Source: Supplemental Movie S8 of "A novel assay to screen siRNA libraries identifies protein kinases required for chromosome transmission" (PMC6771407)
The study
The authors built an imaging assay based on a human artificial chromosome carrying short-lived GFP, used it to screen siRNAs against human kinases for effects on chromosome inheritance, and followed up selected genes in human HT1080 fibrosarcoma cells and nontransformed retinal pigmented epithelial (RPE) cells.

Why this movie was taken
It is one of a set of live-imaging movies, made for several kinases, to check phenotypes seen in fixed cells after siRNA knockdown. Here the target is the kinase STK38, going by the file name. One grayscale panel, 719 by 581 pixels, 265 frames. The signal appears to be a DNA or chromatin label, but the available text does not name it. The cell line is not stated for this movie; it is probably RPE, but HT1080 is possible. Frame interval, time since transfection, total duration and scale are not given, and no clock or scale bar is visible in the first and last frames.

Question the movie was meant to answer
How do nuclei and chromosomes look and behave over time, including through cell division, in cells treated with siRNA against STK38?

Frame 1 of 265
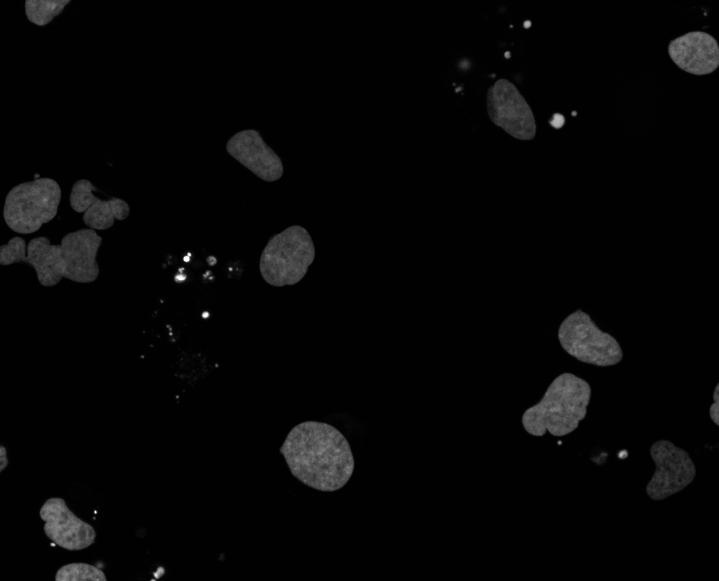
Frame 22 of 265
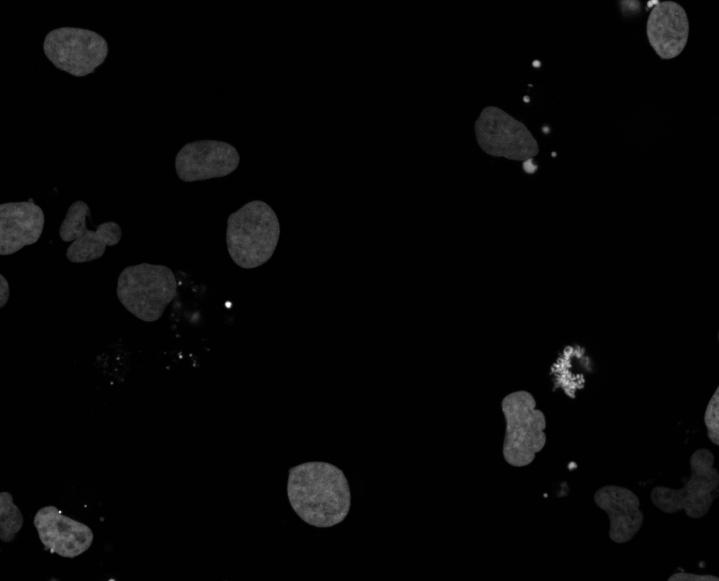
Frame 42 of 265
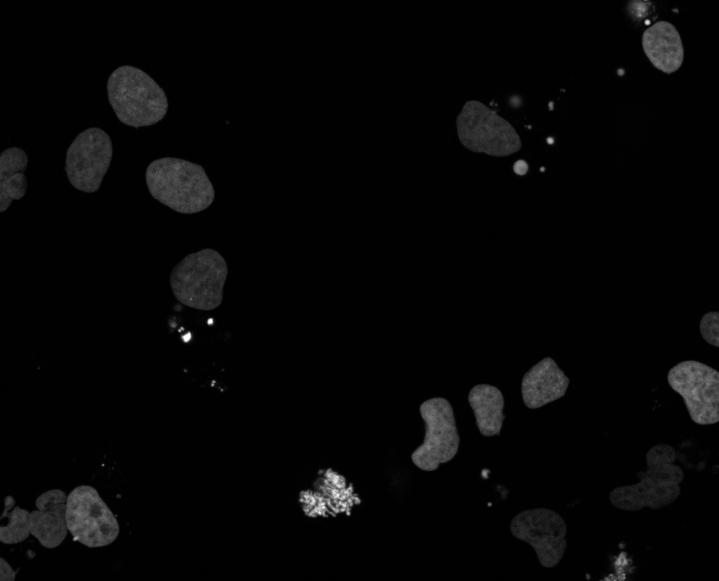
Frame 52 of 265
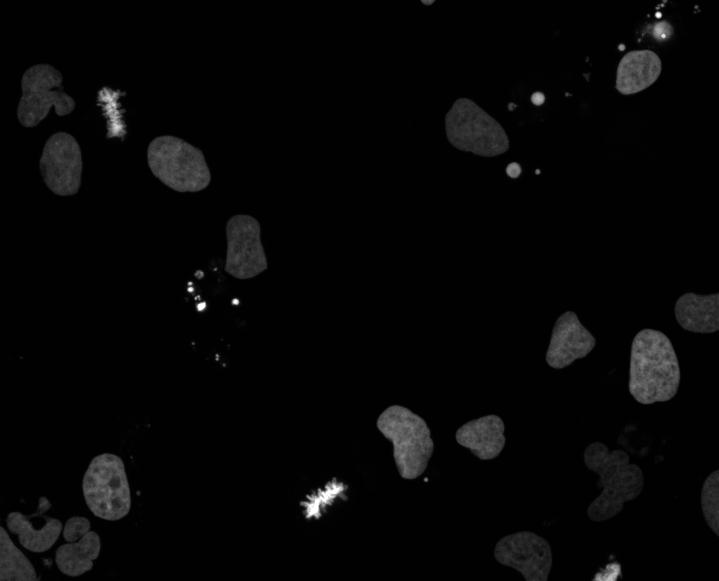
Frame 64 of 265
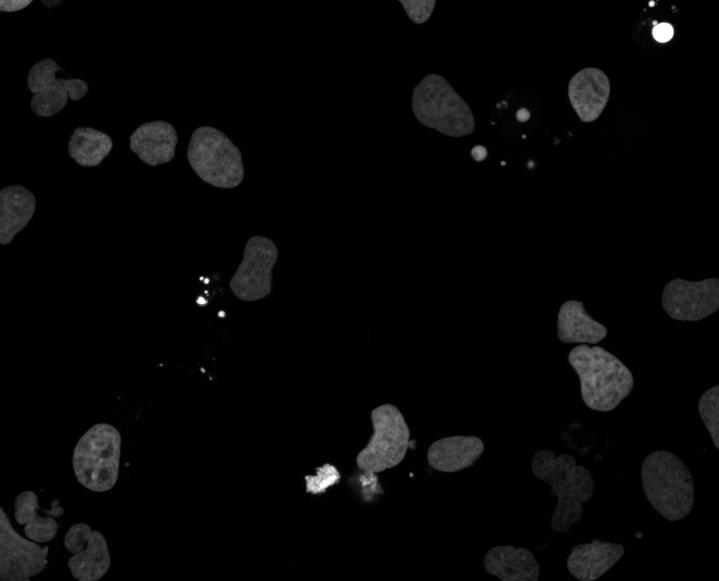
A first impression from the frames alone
A nucleus strongly lobed at frame 1 loses its lobes, enlarges and divides promptly, correcting the summary. Frames: the scalloped nucleus at frame 1 can be followed by position as the waisted neighbour of the first divider (31-38), the crescent (42-76) and the broad oval (90-106). It enters prophase at 113-114, forms a plate at 119-122 and has two sets by 124. The summary said no clearly tracked lobed nucleus divided; this track contradicts that. Inference: at least some lobing is a reversible envelope or mechanical state that does not block G2 exit, and not evidence of arrest or failed cytokinesis. Alternative: the identity was swapped between sampled frames, though it has few close neighbours.

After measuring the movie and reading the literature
Scalloped nucleus smooths out, then divides
One cell nucleus with a scalloped outline lost its scallops, swelled and then divided, so a misshapen nucleus does not by itself prove that a cell has stopped dividing; reversible nuclear folding of this sort is already known, and whether misshapen nuclei divide as often as smooth ones could not be settled.

Missing tests first. There is no matched control, envelope or actin marker, DNA measure or known frame interval, and too few misshapen nuclei. Cause, dependence on STK38 and division rate therefore remain untested.

What is seen concerns one nucleus. The nucleus scalloped at frame 1 of the STK38 movie is the one that divides at 124: it overlaps itself by at least 0.69 between frames over 1-62, and through contact with two small daughters it is followed by eye as the only large crescent.

It changes in two steps. Three or four shallow scallops are gone by about frame 49, leaving a smooth crescent. Between 78 and 90 the crescent opens to an oval; area at 106 is 50% above frame 79 but only 29% above frame 1. Chromosomes condense at 113-114, form a plate and part at 124, about nine frames after envelope loss, like one smooth-outlined divider and faster than another. A thin chromatin thread at 124 is gone by 126. 'Strongly lobed' overstates the start.

Two nuclei in the PINK1 movie agree. One stays polylobed until it condenses at 168 and splits at about 182. Another, notched at 80 and dented at 190, smooths and is in mitosis at 236. So 3 of 3 misshapen nuclei checked through by eye entered mitosis, but they were chosen because they did.

An attempted rate does not settle more. Raw counts were 3 of 12 for the most indented nuclei, 2 of 13 intermediate and 7 of 26 smooth. Image checks removed one of the three as a touching pair and showed another to be merely bent; two known dividers had been missed among the intermediate ones. Only one strongly lobed nucleus, in the PINK1 movie, is verified to divide. In the STK38 movie none was seen to: one was followed for 213 frames without dividing. Lobing may therefore still carry a cost. Nor does one division reveal how the shape arose.

The cause is inferred. Scallops went while area was lowest, so growth alone cannot explain the first step; changing mechanical load may. Rotation of the nucleus is not excluded.

In the passages and Figs 6-8 read, the source paper says nothing of this. The nearest paper shows wrinkles in RPE1 nuclei reversing on spreading, and blebs are known either to be reabsorbed or to last into mitosis. What is left is a well-followed example, useful as a caution against reading misshapen nuclei as arrested cells.

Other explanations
(1) Identity swap: against, overlap and image series; about 1%. (2) Rotation out of the viewed plane hides scallops: for, a single 2D view of a moving cell; against, absence from 49 onward and sharp edges; about 15% as main cause, not excluded. (3) Growth in S/G2 removes slack: for, area and signal rise 79-106; against, scallops went by about 49 when area was lowest. Could explain the second step, about 50%; no cell-cycle marker. (4) Specific to STK38 loss: against, two cases in PINK1 siRNA; no matched control; about 10%. (5) Shape inherited from an earlier faulty mitosis: untestable for this nucleus, already scalloped at frame 1; compatible with the best explanation. (6) Strong lobing does reduce division although mild scalloping does not: for, no strongly polylobed STK38 nucleus seen dividing and only one verified in PINK1; against, that one. Open, about 45%.

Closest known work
NEAREST, PMC13650492 (passages opened): live MCF10A and RPE1 nuclei wrinkle on rounding or crowding and smooth on spreading as area rises; passive and reversible. Same: reversible folding with area increase. Left as new: only that chromatin-outlined scallops were followed through to division in kinase-siRNA cells. PMC13761373 (passages opened): nuclear blebs in mouse fibroblasts, half reabsorbed in interphase, half lasting to mitosis; the same two fates, but small blebs. This already shows misshapen nuclei entering mitosis. PMC10308086 (opened in part): excess lamina area stored in folds is smoothed on flattening. PMC10338514 (opened in part): nuclear area grows through interphase; fluctuations fall from G1 to late S and rise inward in late G2/prophase. PMC13327547 (opened in part): progerin lobulation appears after division. PMC6726894: abstract only.

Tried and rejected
Threshold tracking fails at contact (63-77; split masks and eye used instead). Notch counts per movie (at least 3: STK38 16%, PINK1 19%, NC 9%, TAOK1 5%) are confounded by touching pairs and acquisition. Backtracking mitoses: several tracks short, the 4 scored NC tracks ended on a non-dividing neighbour, one PINK1 track was a fragment cluster, so no control value. Against the smoothing idea in general: most backtracked dividers were already smooth, so smoothing is not a usual prelude. Forward seeds: two pairs fell on one nucleus and one drifted. A check returned nothing. A check rates are not used as evidence of equal division because of the errors found in checks.

